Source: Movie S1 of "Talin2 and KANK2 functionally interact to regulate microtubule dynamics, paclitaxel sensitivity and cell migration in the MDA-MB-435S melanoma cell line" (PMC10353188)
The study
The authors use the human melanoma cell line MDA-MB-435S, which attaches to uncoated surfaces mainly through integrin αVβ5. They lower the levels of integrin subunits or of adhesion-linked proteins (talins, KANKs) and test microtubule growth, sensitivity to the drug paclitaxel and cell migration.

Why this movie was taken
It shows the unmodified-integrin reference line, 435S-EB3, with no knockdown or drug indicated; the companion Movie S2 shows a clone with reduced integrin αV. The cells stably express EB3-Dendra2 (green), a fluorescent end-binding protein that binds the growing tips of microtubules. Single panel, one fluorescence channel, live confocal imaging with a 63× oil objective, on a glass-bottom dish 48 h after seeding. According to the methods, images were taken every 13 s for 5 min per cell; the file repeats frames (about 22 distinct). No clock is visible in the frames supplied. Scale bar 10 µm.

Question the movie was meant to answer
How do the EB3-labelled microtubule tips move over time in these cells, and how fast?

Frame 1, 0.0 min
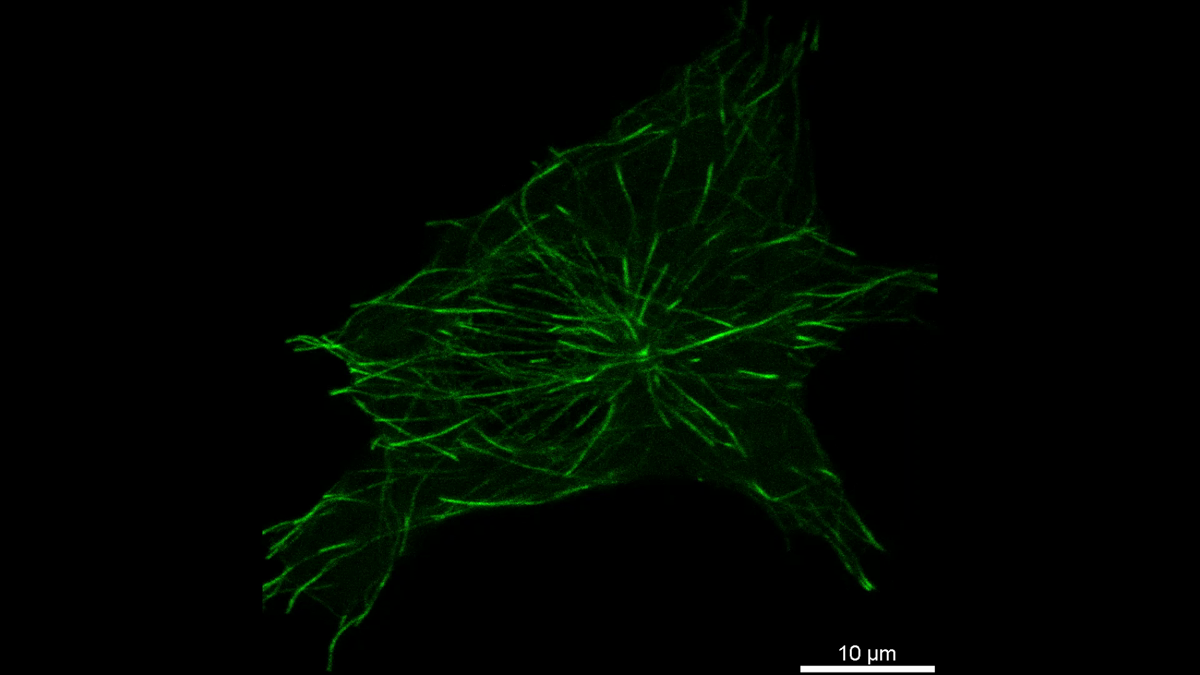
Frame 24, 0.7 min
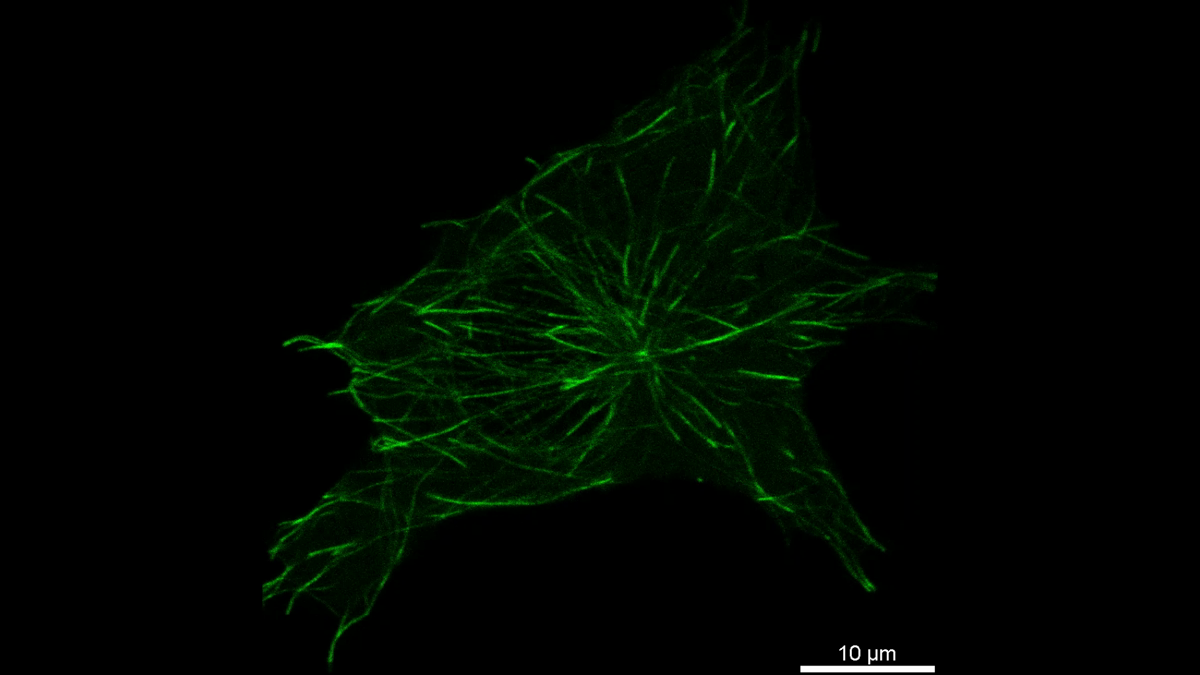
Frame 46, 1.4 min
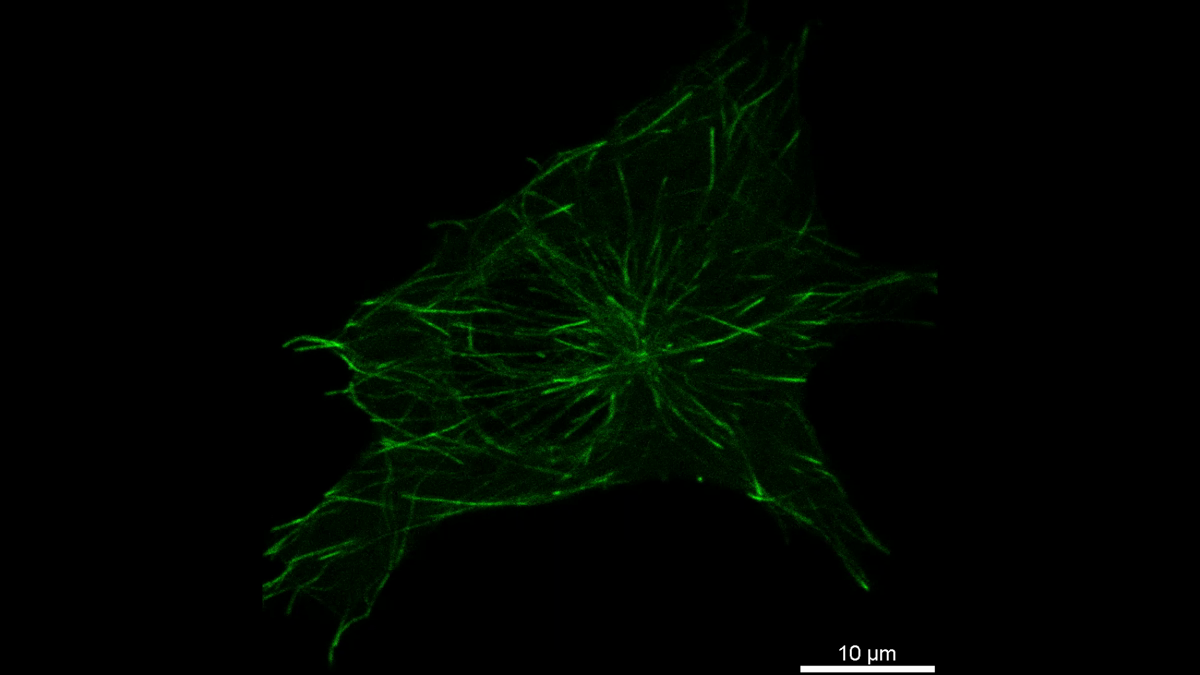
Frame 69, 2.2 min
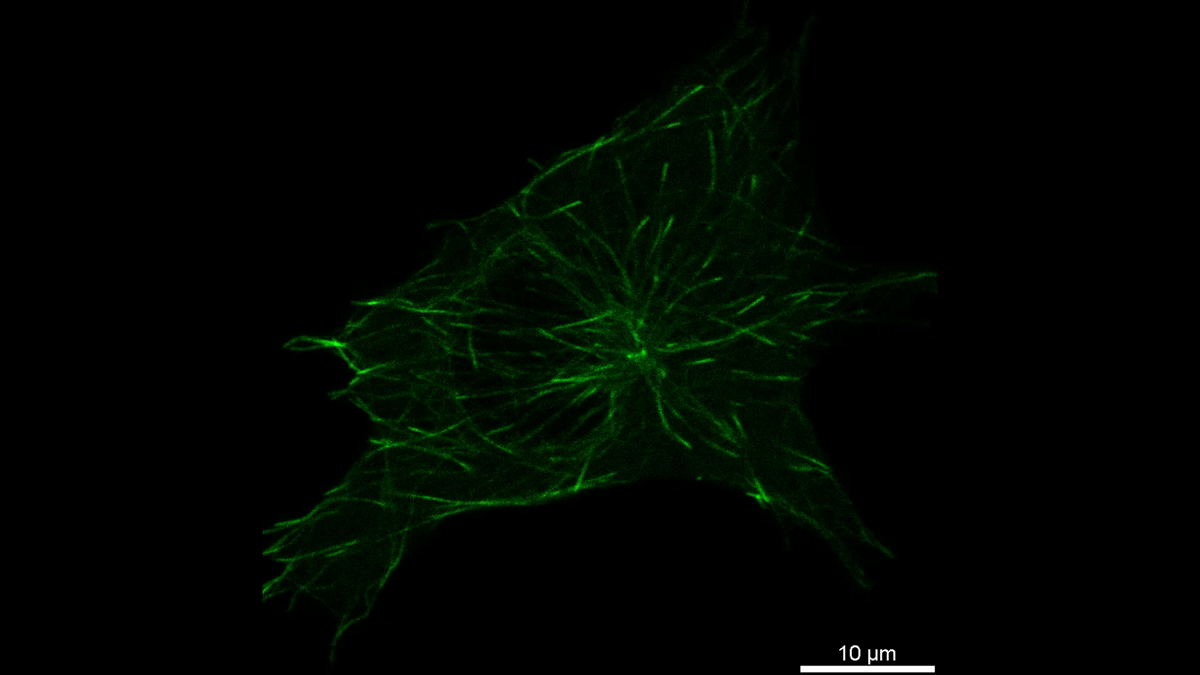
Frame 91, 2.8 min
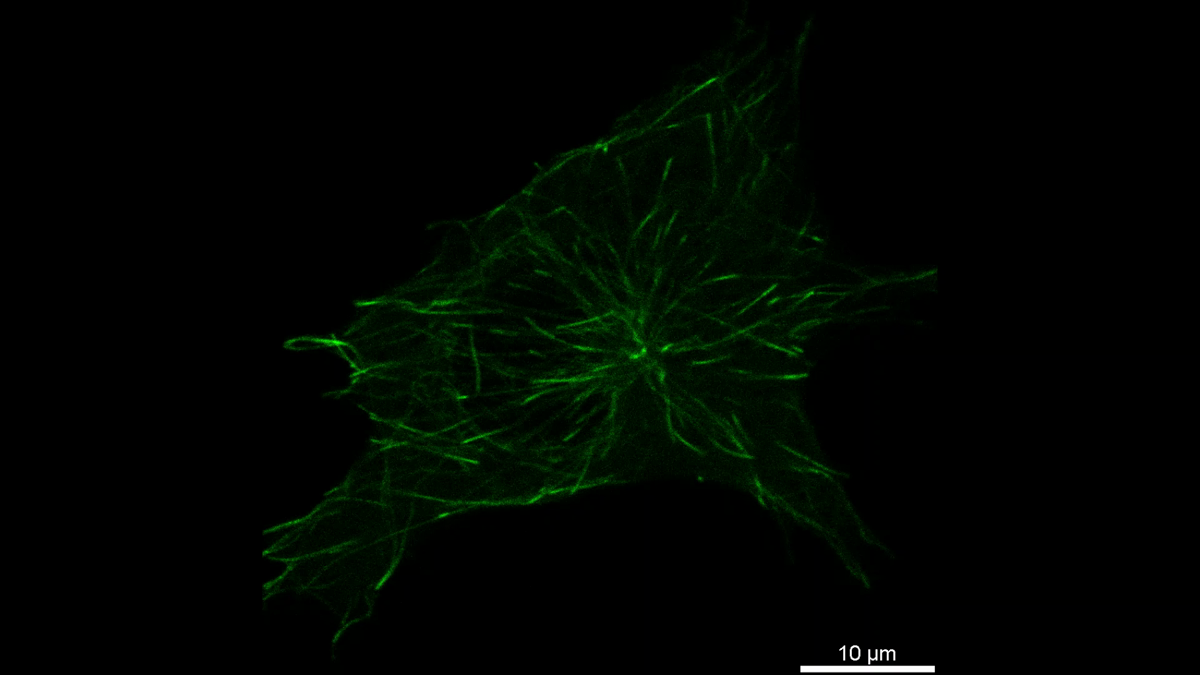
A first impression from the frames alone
Long EB3 streaks on slowly growing microtubules: cap length and growth speed do not match. Frames: EB3 streaks are often several micrometres long, yet easily followed ends advance only about 1-3 µm/min. Established: EB3 binds young lattice, so comet length is roughly growth speed times decoration time, and slow growth should give short comets. Inference: EB3 stays on the lattice for about a minute, or it binds mature lattice. Overexpressed EB3-Dendra2 is the plainest cause. Imaging below 37 °C would slow growth, shrinkage and probably cap maturation together, and could explain more of the movie at once. Slow GTP hydrolysis or a stabilised lattice in this line would be the more interesting cause. It matters because this line is the baseline for later comparisons of growth speed and paclitaxel sensitivity.

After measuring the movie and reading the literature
Long glowing tips on unusually slow microtubules
In one reference cell, 204 of 223 fitted moving microtubule ends advanced at only 0.75-4 µm per minute (median 1.5) while the EB3 label stayed on new stretches for about a minute; label streaks were about as long in all five companion movies, where ends moved two to four times faster, and the cause is untested.

First, what could not be tested: stage temperature, the true frame interval, EB3-Dendra2 level, and repeat cells. The cause is therefore open; the observation is measured in one cell.

EB proteins mark freshly added tubulin, so a streak should be about growth speed times label duration. In the reference cell, kymographs show straight tips advancing a few micrometres over one to two minutes and leaving a wake that fades. Among fits moving at 0.75 µm/min or more, 204 of 223 lie at 0.75-4, median 1.5; paused ends were excluded. Half-intensity length is 3.1 µm, or shorter, 1.6 µm, by a cruder skeleton measure. Signal behind tips halves in about a minute. Bright synthetic comets at 10 and 15 µm/min were found 8 and 7 times of 10, so a large hidden fast population is unlikely, but at 1.5 µm/min only 4 of 8 detected speeds were close. The authors' drawn track in this movie reads about 4.6 µm/min, faster than most of my fits. Thus length and speed mismatch only if a decoration time of seconds is assumed.

Long streaks recur in 5 of 5 other movies (2.3-3.2 µm); the slow growth recurs in 0 of 5 (medians 3.0-5.6 µm/min). Decoration is shorter there. The relation is not a clean law: the KANK2 cell decorrelates more slowly than the αV-low cell despite a higher median speed, length falls mildly with speed, and decorrelation depends on speed. The control-siRNA cell is about 2.3 times faster than this reference cell, more than the 1.6-fold αV effect the paper reports. Two single cells cannot overturn averages over hundreds of microtubules, but the paper plots only relative speeds.

A common rate factor, such as a cool or variable stage, is my leading inference at about 40%: no stage temperature appears in the passages read. Against it, cell edges in S1 moved as much as in other movies. High EB3 level, ordinary cell variation and a wrong interval remain; agreement of methods and figures on 13 s weighs against the last.

The nearest precedent opened is VEGF-treated endothelial cells, with slower growth and longer EB1 comets. HT1080 EB-3 comets at 37 °C move at 14-20 µm/min with ~2 s decoration, and slow hydrolysis lengthens EB3 comets in vitro. This is a more extreme case of a known kind. Next: stage thermometer, 1-2 s time-stamped frames, several cells sorted by EB3 level.

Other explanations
1. High EB3-Dendra2 or mature-lattice binding (about 25% as main cause). For: stable transfection; faint whole-microtubule signal; long streaks in 6 of 6 movies. Against: wakes fade with age; slow growth unexplained. Level not testable: display gain unknown.
2. Cell-to-cell or physiological difference, with slower cap maturation and growth (about 20%). For: only one cell per condition, so ordinary variation is not excluded; VEGF-treated cells show slower growth with longer EB1 comets. Untested.
3. Frame interval wrong for S1 (about 10%). For: rescales speed and decay but not length. Against: methods, Fig. 5A and the Fig. S8 legend agree; edge motion not unusually small.
4. Smoothing, overlap or selection as the whole cause (about 5%). Against: isolated kymographs, synthetic controls. Overlap may inflate length; mild smoothing not excluded.
5. Phototoxicity: not tested.

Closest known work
Nearest: PMC3672205 (opened in passages): VEGF slowed growth 11.3 to 8.4 µm/min while EB1 comets lengthened 2.17 to 3.03 µm, called counterintuitive. Same direction. Left as new: a far larger slowing with EB3-Dendra2, and a several-movie comparison of speed, length and decoration, one main cell each.
PMC8606533 (opened in passages): HT1080 EB-3 at 37 °C, 13.9-19.7 µm/min, comet ~1.25 µm, decoration ~2 s, cells without overexpression patterns. S1 is about tenfold slower.
PMC7018511 (opened in passages): slow-hydrolysis tubulin in vitro gives longer EB3 comets, fourfold lifetime.
PMC13322201 (opened in passages): EB1 comet length rises with speed in interphase; the slope changes in mitosis.
PMC13081611 (opened in passages): same group, RPMI-7951 with the same EB3-Dendra2 every 33 s, relative velocities.
PMC10353188 (source, opened in passages).

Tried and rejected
Aliasing of fast comets: unlikely, bright synthetic comets at 10 and 15 µm/min were found 8 and 7 of 10. First tracker timed out, vectorised. Temporal blending as whole cause: unlikely, mild smoothing not excluded. Exponential fits to the median profile hit the offset bound (-0.2), so half-lengths were used. Cell-edge motion as independent clock: no slowing found in S1, weak test. Length against speed inside S1: no rise from 0.75-2 (3.3 µm) to 2-4 µm/min (3.4 µm), but slow fits include pauses and cell-edge ends. Brightness as EB3 level: not used, gain unknown. Six searches found no paper with this cross-cell pattern; titles and abstracts only.

